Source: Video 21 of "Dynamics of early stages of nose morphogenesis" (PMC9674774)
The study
The author films living chicken embryos by time-lapse microscopy to study how tissue moves and deforms as the sensory organs of the head form, mainly the nose, with the eye and ear for comparison.

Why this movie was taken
It appears to be the ear comparison for the nose movies. It is a single grey-scale panel. The paper states that all its observations use white light on ordinary microscopes, with no staining or fluorescence, and a double slit to enhance contrast, so brightness is not a molecular marker. No treatment is mentioned. White arrows labelled "Ear sector" are annotations present in the last frame. Scale bar 1 mm. Exact stage, view, frame interval and duration are not known, and no clock is printed.

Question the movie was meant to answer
How does the tissue of the ear region change in shape and organisation over time?

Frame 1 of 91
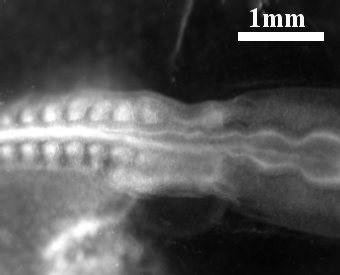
This is a living chick embryo around the hindbrain, where the inner ear will form. The epithelial neural tube runs along the midline; behind the head, paired somites flank it as blocks of mesoderm that will give vertebrae, muscle and dermis. Toward the head the tube widens into brain vesicles, and its scalloped walls near the ear region probably mark hindbrain segments. Contrast comes from light scattered by tissue thickness and edges.

In birds the otic placode forms in surface ectoderm beside the hindbrain, from rhombomere 4 to the posterior hindbrain [PMC10045822]. It starts to bend inward around HH10–11, as its cells elongate and constrict apically [PMC4736041], and the cup later closes as the otic vesicle. The movie asks how this tissue deforms within a moving, growing head.

Bending may already have begun on the narrower flank: between the most anterior somite and a bright lobe ahead of it, the body outline dips into a shallow hollow with a faint bright inner rim, roughly 115 µm below the lobe. The broader flank shows only a vague dim patch at the same level, without an edge. Brighter tissue flanks the tube here and ends abruptly toward the head. The flanks differ in width, perhaps through tilt or early turning. A faint rounded outline beside the broader flank may be the heart. The anatomy suggests roughly stage HH10–12.

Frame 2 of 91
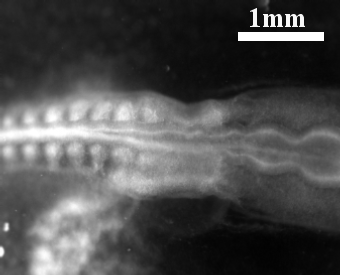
The ear region holds its form over this interval: the bright tissue flanking the hindbrain still ends abruptly at the same level, and the brain constrictions keep roughly their positions. The shallow hollow on the narrower flank stays much as it was, and the patch opposite gains no edge, which fits epithelial folding being slow compared with one frame step.

The trunk moves a little more. Somites on both flanks shift about 15 µm toward the head and 10 µm sideways toward the broader flank, while tissue beside the hindbrain shifts only about 5 µm headward. The embryo probably settles or tilts slightly; real shortening of the axis would look similar over one step. No new somite boundary is evident.

The largest change lies outside the body axis, where a blurred arc beside the trunk becomes a patchier mass lying farther toward the tail. It is probably yolk or extraembryonic tissue shifting at another depth, perhaps jostled by the embryo or its membranes; it moves too independently of the somites to represent ear morphogenesis.

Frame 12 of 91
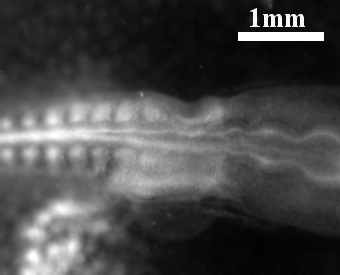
The ectoderm of the profile hollow is folding more sharply, so far only clearly on that flank. Between the most anterior somite and the bright lobe ahead of it, the hollow gains a crisper curved rim, while its floor stays put and the lobe's outer contour rises by at most 30 µm. Otic cells bending the placode inward would concentrate scattering tissue this way; a slight tilt, or the body wall narrowing here, could also do it. The opposite flank keeps its dim patch but still shows no edge around it, so I would not yet call a cup there.

Next to that broader flank, the rounded outline gradually becomes clearer without moving measurably outward. Its position fits a heart tube looping to one side, as chick hearts normally bend and rotate rightward between HH10 and HH12 [PMC4129494], but no growth or beat can be resolved here.

The somites keep their number and are spaced slightly wider, so no lasting axial shortening follows the first step. The extraembryonic mass mainly breaks into distinct patches and drifts tailward.

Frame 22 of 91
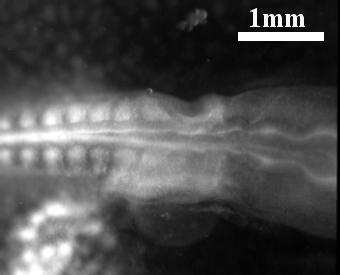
The ectoderm on the profile side continues to fold, mainly by sharpening its lips, which supports an otic cup. The tailward wall becomes a crisp oblique edge and the bright lobe narrows into a sharper lip. The hollow looks rounder but deepens little: its headward lip rises about 25 µm outward and its floor follows by nearly 20 µm. Placode cells constricting apically would probably bend the sheet at its borders this way, although cell shapes cannot be resolved and narrowing of the body wall remains possible.

The broader flank now offers a first hint of a matching fold. A faint curved edge appears on the tailward and midline sides of its dim patch, at the level of the hollow opposite. This cup, if it is one, would be seen nearly face-on because the embryo is turned.

The presumed heart grows too: its outline bulges roughly 70 µm farther from the body, consistent with continued looping or filling. The posterior somites drift about 20 µm tailward relative to the ear region, compatible with slight axis elongation. No somite is added within view.

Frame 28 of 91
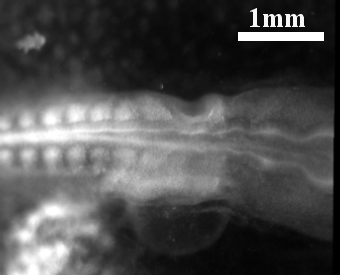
The ectoderm beside the hindbrain is probably folding on the second flank too. In the broader flank, the dim patch next to the neural tube is hardly any darker than before, but its curved edge on the tailward and midline sides becomes clearer. It lies level with the U-shaped hollow opposite, so the two could be a pair of otic cups, one in profile and one nearly face-on. A forming edge around an unchanged patch suggests the sheet is bending at the placode border rather than the tissue beneath simply thinning. The hollow in profile deepens only slightly, by about 20 µm, as its headward lip rises and brightens.

The presumed heart changes fastest. Its outline draws back slightly and then bulges, ending about 100 µm farther out, with its headward edge advanced by a similar distance and a thin wall around a dark interior. That fits looping or a fluid-filled cavity expanding; the brief reversal could be different moments of the beat caught by widely spaced frames, but beating is not resolved. Somite number and brain constrictions hold steady, so these shape changes are local rather than whole-embryo movement.

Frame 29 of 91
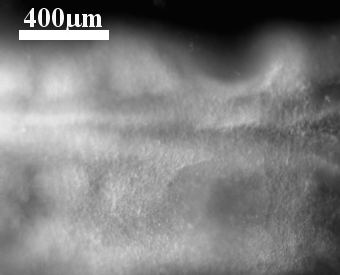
The surface ectoderm now shows more clearly how it is sinking beside the hindbrain, because the movie cuts to a roughly 2.6-fold closer view focused near the surface. The jump in size is therefore not growth. Scaled, the hollow in profile is still about 400–450 µm wide and 250 µm deep, so this is probably the same embryo at a similar time, though a gap can't be excluded.

On the opposite flank, the dim patch now has a sharp, curved rim on its tailward and midline sides, with a darker centre. That strengthens the reading of paired otic cups, one in profile and one face-on, and makes simple mesenchymal thinning less likely. Its headward and outer edges remain gradual, so the sheet may be folding more steeply on the tailward and midline sides. The fine grain over the surface is probably ectodermal cells, while the deeper somites and neural tube blur. Apical constriction remains inferred.

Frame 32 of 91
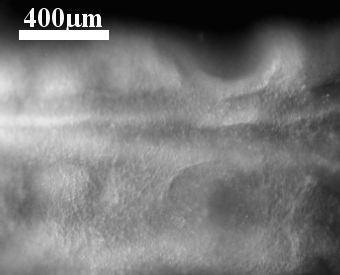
The otic ectoderm seems to be folding along a longer stretch of its margin rather than sinking further. In the face-on cup, the tailward and midline rim sharpens step by step into a continuous arc that reaches farther round the tailward side, while the dark centre stays in place. In the profile hollow the floor barely moves, but the headward lip becomes crisper and more upright, and a clear crease forms on the tailward wall. Both cups changing together suggests a tightening bend at the placode border, probably as its cells narrow apically while surrounding ectoderm stays flatter.

Part of this sharpening may be optical, because the surface grain also comes into focus tailward over the anterior somites, as if the ectoderm there were rising or the focus shifting. The rim's extension is harder to explain that way. The somites and neural tube scarcely move, so the folding remains local, and neither cup is visibly closing yet.

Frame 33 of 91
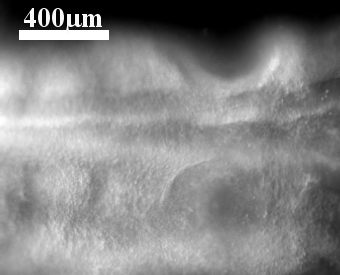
The otic ectoderm keeps its form over this step, and much of the apparent change is not biological: nearly the whole tissue field brightens together by about 10–20%, so the illumination or exposure probably changed. Brighter lips therefore do not by themselves mean more folding.

One local difference remains after allowing for that. In the face-on cup, the tailward and midline rim stands out from its surroundings as a thin bright crest along the same arc, with the dark centre still in place, and it shifts only about 5 µm headward. That fits a sheet bending sharply where placode meets surrounding ectoderm, so that a steep face scatters more light, though a small focus shift could contribute.

In the profile hollow, the headward lip's inner face looks broader and brighter, but the floor stays put, so the cup has not measurably deepened or closed. Because the neural tube and somites move less than 10 µm, this step adds definition to the folds rather than new extension.

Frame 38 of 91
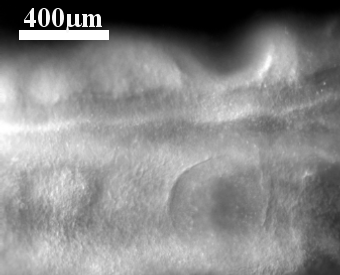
The face-on otic cup is acquiring a border on two sides: its tailward rim curls gradually round into a smooth semicircle, while a thin, straighter fold appears step by step on the headward side. Together they span about 430 µm, close to the width of the profile hollow, which strengthens the reading of paired cups. The headward line runs on past the cup toward the hindbrain, so it may begin as a crease along the edge of the ear territory before becoming the cup's own lip. The outer side still has no sharp edge, so invagination may be lagging there.

The tailward rim also creeps roughly 20 µm toward the cup's centre, and in profile the headward lip leans inward by about 20 µm. These shifts could be the first narrowing of the mouths, probably driven by apical actomyosin contraction plus bending at the placode border, though neither force is visible here.

The profile hollow moves outward by about 20 µm, while the somite nearest the face-on cup moves about 30 µm the other way, away from the midline, with hardly any shift along the axis. The flank therefore seems to be rolling further into view, with its clearer outline partly a matter of focus.

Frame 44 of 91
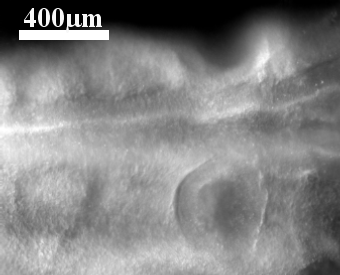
The face-on otic cup is narrowing mainly by its tailward margin moving inward. This rim advances about 25 µm headward in small steps while the headward fold nearly holds position, so their span shrinks from about 430 to 400 µm. The cleft bordering the nearby somite does not follow; it even slips a few micrometres tailward. The ectoderm just behind the rim does move headward with it, as if the cup draws in the surrounding sheet. Rolling about the long axis should barely foreshorten this tail-to-head span, so the narrowing is probably real.

A second, inner arc also emerges gradually around the dark centre, roughly 100 µm inside the rim. It probably marks where the epithelium drops from a sloping shoulder into the deeper cavity, though it could be a deeper wall seen through the lip. The headward fold brightens and extends outward, but the outer side remains without a sharp border, so that part still appears to lag.

In profile, the hollow shifts about 20 µm outward as the hindbrain wall tilts further, fitting rotation. In the author's low-power movie of another 2-day embryo, head turning likewise brings one ear pit into full view. Both cups remain open.

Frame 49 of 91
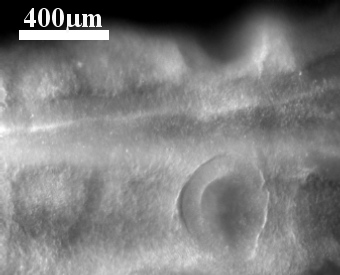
The face-on otic cup is now gaining its midline border more than narrowing. Its tailward rim bends progressively round on the side next to the hindbrain, from an oblique edge into a smooth curve, leaving only a short faint stretch before the headward fold. That fold also lengthens slightly outward, so the bend at the placode margin is becoming a nearly continuous lip, with the outer side still lagging.

The inner arc sharpens steadily around the dark cavity, making a real step between sloping shoulder and deeper pit more likely, probably as placode cells keep bending the sheet inward. The mouth shrinks only about 10 µm tail-to-head, so narrowing has slowed.

In profile, the hollow's floor moves roughly 25–30 µm further outward, more likely rotation than the cup flattening. Surface grain sharpens over the hindbrain while its deeper wall blurs, so a small focus change may exaggerate the crispness of both arcs. Neither cup has closed.

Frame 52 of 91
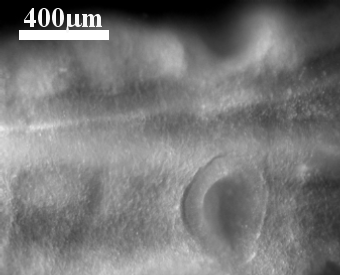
The face-on otic cup keeps narrowing, and its margin now reaches farther around the lagging outer side. The tailward rim moves about 10–15 µm headward while the headward fold shifts slightly the other way, so the mouth shrinks from roughly 385 to 365 µm. The nearby somite cleft stays within about 2 µm of its place, so the two edges are converging locally rather than drifting.

The tailward rim extends obliquely outward toward the end of the headward fold, leaving a shorter unbordered gap. The deeper cavity tapers toward this gap, giving the cup a teardrop outline. Closure therefore looks uneven around the margin, probably because bending at the placode border reaches the outer side last.

The headward fold loses its bright crest, and its straight continuation toward the hindbrain fades, leaving a smoother lip that follows the cup's own curve; changing focus or tilt could contribute. In profile, the other cup moves about 20 µm further outward and its headward lip blurs. Its mouth also narrows, so folding probably continues on both sides despite the rotation.

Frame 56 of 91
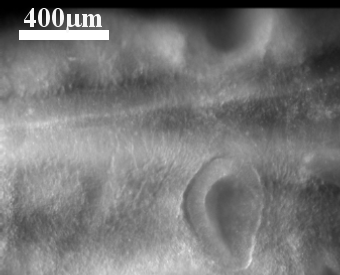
The face-on otic cup keeps narrowing, now from both ends. The headward lip moves about 15 µm toward the cup's centre and the tailward rim about 8 µm, so the mouth shrinks from roughly 365 to 340 µm. The nearby somite and its cleft drift about 5 µm tailward, so part of the headward lip's shift may be carried with the flank; once that is allowed for, neither edge clearly leads.

The lagging outer side is also catching up. The headward fold becomes a continuous crest that curves round the outer tip and nearly meets the tailward rim. The clearest remaining gap lies beside the hindbrain. The cavity runs right up to the headward lip, whereas the tailward side keeps its sloping shoulder, so that lip is probably steeper or beginning to overhang.

The hindbrain midline and profile hollow shift another 20–30 µm outward, consistent with continued rotation. A dark wedge in the hindbrain becomes sharper, perhaps its thin roof coming into focus. Neither cup has closed.

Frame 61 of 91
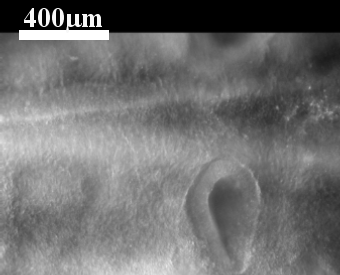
The face-on otic cup has nearly joined its border beside the hindbrain, where the last clear gap remained, and its mouth is still narrowing. The tailward rim now runs round the midline side into a bright headward lip. Both edges draw inward by roughly 12 µm, shrinking the mouth from about 340 to 320 µm; because they converge while the nearby somite holds still, drift cannot explain it. Ectoderm just ahead of the headward lip moves with it, as if drawn toward the cup. The deep cavity becomes a sharper teardrop tapering to a slit at its outer end, as if the walls are approaching there first. Continued bending at the placode border, perhaps helped by tightening of the rim, would produce this, but the cup stays open.

The profile hollow moves about 25 µm farther from this cup and blurs, consistent with continued rotation. The field is being realigned on the face-on cup, so such shifts are relative to it.

Bright specks become more numerous over the headward hindbrain, about three times as many as before. They may be rounded or dying cells on its thin roof, or surface material coming into focus.

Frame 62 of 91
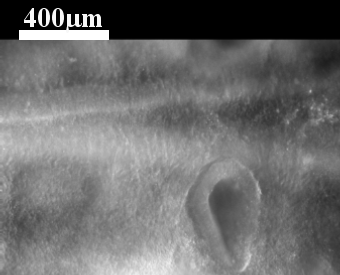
The face-on otic cup holds its shape over this single step. Its mouth stays about 320 µm tail-to-head, and the deep cavity keeps its teardrop outline with the slit at the outer end. Closure is therefore slow compared with one frame interval, and the narrowing reported earlier builds up over several frames rather than in sudden contractions. The headward and midline lip looks slightly smoother and less sharply lit, perhaps as the fold rounds over, but a small focus change would look the same.

The clearest difference lies over the hindbrain, where fine, bright grains become more distinct on the narrow bridge between the two darker stretches of roof. These are probably surface ectoderm or roof cells coming into focus; emerging neural crest is possible but cannot be identified here. The headward specks persist in place, so they are real objects rather than flicker. The opposite hollow is cropped further by field realignment, not by closing.

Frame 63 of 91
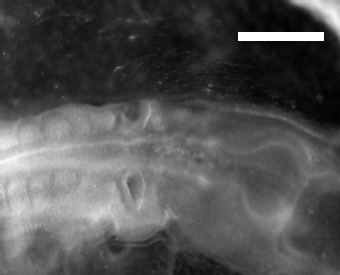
Both otic cups are still open. The movie cuts to a view about 2.6 times wider, so the change in size is not shrinkage. The face-on cup keeps its teardrop cavity and pale shoulder, and the specks persist over the hindbrain roof, so this is probably the same embryo at a similar or slightly later time.

Taking the bar as 1 mm, the face-on mouth is about 320 µm tail-to-head, the same as before the cut, although the cavity inside looks slimmer. The cup in profile, cropped until now, is a rounded pit about 300 µm across with a sharp headward lip, down from 400–450 µm when it was first seen up close. Both lie at the same hindbrain level behind the rounded brain vesicles, which strengthens the paired-cup reading. The profile cup has probably narrowed along with the other, so its displacement during the close-up was rotation and did not mean it was flattening.

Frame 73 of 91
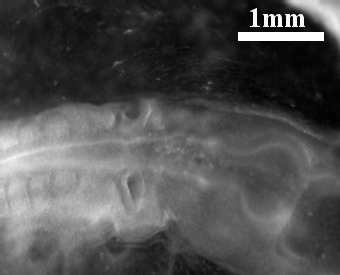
Both otic cups remain open and change only slightly, but the embryo is still moving throughout this interval, gradually rather than in one step. The face-on mouth stays near 320 µm, its headward lip shifting no more than about 5 µm, while the cavity slims by roughly 5 µm. That is much slower per frame than in the close-up. The frame interval may differ between views, so this need not mean that closure itself has slowed.

The rest of the head moves more. The rounded brain vesicle shifts about 20 µm toward the face-on side and slightly tailward, and the profile pit moves about 15 µm the other way, so the two cups spread apart in view. This fits the head continuing to turn or bend, with the profile pit rolling farther outward. The somites and the specks over the hindbrain roof move by less than 5 µm.

The thin folds beyond the body wall on the face-on side shift about 10 µm outward, faster than the cup beside them. Probably these are membranes over the heart region, moving separately from cup folding.

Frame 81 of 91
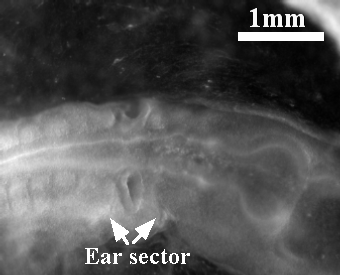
The face-on otic cup is narrowing again, slightly. Its headward lip moves about 15 µm toward the tailward shoulder in small steps, leaving a mouth close to 310 µm and a slimmer, slit-like cavity about 10 µm narrower than before. The shoulder holds still and the nearby somites drift a few micrometres the opposite way, so movement of the whole flank cannot explain it, though the change is only about one resolvable step. Continued bending at the placode border would close the cup this way. In chick generally, the lips begin to fuse around HH16 and the vesicle closes about 8 hours later [PMC12505275], but neither cup has sealed here.

The profile pit moves about 12 µm farther outward and opens more plainly to the outside, which slight rotation could produce; its mouth does not clearly narrow.

The "Ear sector" arrows now bracket the outer side of the face-on cup, supporting its identification as otic. They may mark the whole patch of flank around it, with the cup as its folded centre.

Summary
The chick inner ear begins as surface ectoderm beside the hindbrain that bends inward into a cup. In other chick work, otic invagination starts around HH10–11 with cell elongation and apical constriction [PMC4736041]; those cell changes are inferred here. No clock is printed, so times are frame numbers.

At frame 1 the neural tube and somites are formed, and one flank already shows a shallow hollow in profile, while the other has only a dim patch without an edge. By frame 28 the profile hollow has sharper, higher lips and the patch gains a curved rim, while the presumed heart bulges outward, mostly after frame 12. In the closer view from frame 29, the face-on cup builds its rim in order: tailward and midline first, then headward, then the outer side and the remaining midline gap. Its mouth narrows from about 430 µm at frame 38 to 400 at frame 44 and 320 at frame 61, becoming a teardrop. The wider view from frame 63 shows paired open pits. The face-on mouth measures about 310 µm by frame 81, still unsealed.

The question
The movie answers this partly. Ear-region ectoderm changes from a shallow hollow on one flank (frame 1) to paired hollows (frame 28), and then to a rimmed cup with a shoulder and deep cavity (frame 44). A nearly continuous lip then surrounds a narrowing teardrop mouth (frame 61), and a slit-like cavity remains open in the labelled sector (frame 81). Opposite rim edges converge while the nearby somite holds its place along the axis, so folding is local and not just drift. The profile hollow moves steadily outward during the close-up, as expected if the head is turning. Turning about the long axis should hardly foreshorten the tail-to-head mouth.

It does not show cell shapes, forces, true cup depth or closure. Focus, a brightness step at frame 33 and the cuts at frames 29 and 63 weaken comparisons. Frames 63–81 change slowly but continuously, frames 82–91 repeat one image, and real rates cannot be calculated.

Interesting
1. The face-on rim forms unevenly, and its cavity tapers to a slit at the outer end. Contractility or tissue resistance may vary around the placode border. I am fairly sure of the pattern, less so of the cause. Phosphomyosin and F-actin staining around the rim, or local ROCK inhibition, would test it.

2. Both pits form near the headward end of brighter flank tissue whose abrupt edge exists at frame 1. A difference in mesoderm or ectoderm may mark the ear site before the rim forms. I am moderately sure of the alignment, but the link is a guess. Sections with Pax2 staining, and fate-mapping across the edge, would test it.

3. Bright specks over the hindbrain roof, headward of the cups, become clearly more numerous from about frame 58 and appear to remain at frame 81. They could be dying cells, emerging neural crest or debris. I am sure they persist, but unsure what they are. TUNEL and Sox10 or HNK-1 labelling would separate these.

